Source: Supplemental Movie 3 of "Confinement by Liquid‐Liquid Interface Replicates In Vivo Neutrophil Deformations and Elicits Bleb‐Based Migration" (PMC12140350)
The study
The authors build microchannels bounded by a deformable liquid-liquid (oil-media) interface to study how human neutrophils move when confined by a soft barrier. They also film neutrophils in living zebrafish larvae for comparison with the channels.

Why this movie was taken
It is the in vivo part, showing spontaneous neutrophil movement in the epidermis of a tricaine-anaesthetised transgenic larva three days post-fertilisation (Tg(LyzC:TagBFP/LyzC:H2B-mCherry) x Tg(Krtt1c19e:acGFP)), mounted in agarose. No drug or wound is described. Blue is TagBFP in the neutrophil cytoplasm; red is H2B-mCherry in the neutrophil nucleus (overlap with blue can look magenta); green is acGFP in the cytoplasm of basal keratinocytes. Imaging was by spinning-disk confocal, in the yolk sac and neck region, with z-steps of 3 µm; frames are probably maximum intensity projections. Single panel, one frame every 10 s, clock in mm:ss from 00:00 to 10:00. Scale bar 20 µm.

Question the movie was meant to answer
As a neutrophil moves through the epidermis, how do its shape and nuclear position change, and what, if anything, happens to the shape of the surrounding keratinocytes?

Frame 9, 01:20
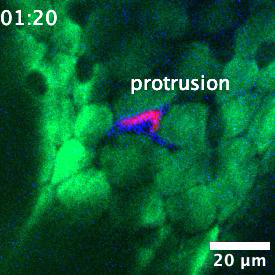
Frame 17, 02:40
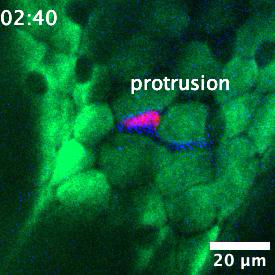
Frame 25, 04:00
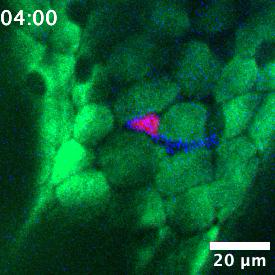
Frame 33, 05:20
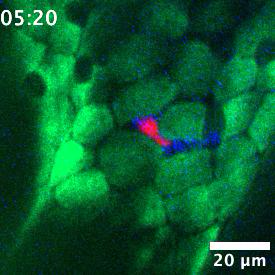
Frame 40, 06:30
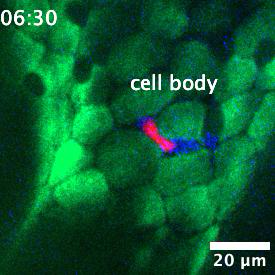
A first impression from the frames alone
Nucleus-free cytoplasm, not the nucleus, does most of the work of parting the keratinocytes. The frames show the seam parting around a thin TagBFP process by 02:40, then widening to about 5 µm as TagBFP fills it (03:00-04:30), while nearly all H2B-mCherry is still at the fork. The nuclear bulk later enters a space that is already about wide enough, and adds only 1-2 µm near the wider gap. The stiff nucleus is often treated as the wedge that opens a path. In dendritic cells, actin pools can dilate the path ahead of the nucleus (PMC12307229). Inference: the neutrophil inflates soft neighbours in two stages, process first and cell body later. Pressure-driven filling and local actin pushing would look alike here.

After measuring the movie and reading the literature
Neutrophil front opens most of the skin gap
In one filmed white blood cell squeezing between skin cells of a live fish, more than half of the gap's final widening was already there before the nucleus arrived at 12 of 14 places measured, although what pushed the gap open was not tested.

The claim's causal half could not be tested here, and one test of it came out unfavourably. There is no actin, myosin or pressure readout, no z-stack and no second cell. At 9 of 14 places the seam began to widen before TagBFP passed its threshold, against 3 where BFP came first and 2 ties. A thin, dim front could explain short leads, but "cytoplasm inflates the seam" is not shown.

The timing half holds in the one neutrophil filmed. The source paper describes a small opening by the protrusion, then maximal deformation as the nucleus-bearing body passes; for this cell it gives about 0, 1.4 and 4.2 µm. Measured at fixed places against the arrival of H2B-mCherry, more than half of the final widening was present before the nucleus at 12 of 14 places along two seams. It was less than half at two: just past the fork, and where the first seam meets the wide gap. The pocket between three keratinocytes reached 4.4 µm by frame 25 and 5.2 µm by frame 31, with red at or near background, and peaked at 5.4 µm. Mid-seam rose from 1.5 µm, matching the paper's early value, to 3.4 µm before the nucleus, and peaked near 4 µm. At a neck near the fork, width stayed at 2.0-2.5 µm while the nucleus threaded through as a dumbbell.

This exceeds ordinary fluctuation at most places. Thirty dark lines elsewhere rose by a median of 0.25 µm (95th percentile 0.97); the pre-nuclear rise passed that at 11 of 14 places. The main rival is that keratinocytes change shape and the neutrophil follows. For it: the empty gap beside the same keratinocyte widened by about 2 µm over the same minutes, and the second seam rose early and stayed wider at the end. Against it: most control lines barely changed and the first seam reclosed.

Three details of the first reading need trimming. Five micrometres applies only to the pocket. The nucleus adds about 0.3-0.5 µm mid-seam, though about 1 µm close to the wide gap. Beside that gap the green never clears, so the cell partly overlies or underlies keratinocyte there.

The three in vitro movies I opened cannot test this, and none of the figures viewed plots it. Path dilation ahead of the nucleus is known in confined dendritic cells (PMC12307229); a review of endothelial crossing assigns gap size to the nucleus (PMC6250837). What is new is one time course between living keratinocytes. The deciding test is width against nuclear arrival in the authors' roughly twenty passages, in z-stacks, with an actin reporter.

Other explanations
Nucleus as main wedge (the authors stress maximal deformation at the cell rear): the largest width does usually coincide with the nucleus, but over half was already there at 12 of 14 places. It keeps a local share at 6-8 and 20-22 µm. About 0.1.
Keratinocytes reshape or retract and the neutrophil follows: supported by width leading BFP at 9 of 14 places, early rise at 33-37 µm, and widening of the empty gap beside the same keratinocyte. Against: small changes at most control lines and reclosure of the first seam. About 0.25 as main cause, likely a contributor.
Thin front too dim to detect opens the seam first: would explain the lead of width over BFP, untested. About 0.3; compatible with the best explanation.
Elastic propping by the nucleus upstream: the pocket was 4.4 µm with the nuclear front about 8 µm back. About 0.1.
Overlay in z: applies at 17-21 µm; elsewhere green falls to 30-45/255. About 0.1 for the whole.
Nuclear lobe hidden in z: Methods say deformations were measured on maximum projections, red at background. About 0.05.
Rivals overlap and do not sum to one.

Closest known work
Nearest: PMC12307229 (passages read). Dendritic cells under high confinement place the nucleus behind a central actin pool that dilates a path for organelles and nucleus. Same: path opened ahead of the nucleus. Left as new: a width time course, at fixed places, for one neutrophil between living keratinocytes; no actin evidence here.
PMC12140350 (source, passages read): same cell, two stages, stress on the cell rear.
PMC6250837 (passages read): review; at endothelium nuclear squeezing is said to determine gap size. Opposite emphasis.
PMC8735623 (passages read): Drosophila macrophages insert a protrusion before the cell body; cortical actin counters tissue resistance and buffers the nucleus. No gap width against nuclear position in the passages read.
PMC3777879 (passages read): T cells without myosin IIA thread cytoplasm through endothelium but the nucleus sticks. Same order; no gap-width course in the passages read.

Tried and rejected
Drift as cause: local shift is mostly along the seam. Threshold choice: three half-depth thresholds, then a baseline-subtracted measure that lowered two places below half. BFP-area segmentation abandoned: the thin process falls below threshold before about f21. First control lines were weak, four of five with poor flanks; replaced by 30 automatically chosen lines. Filling before opening: not supported at 9 of 14 places. In vitro movies as replicates: not usable.

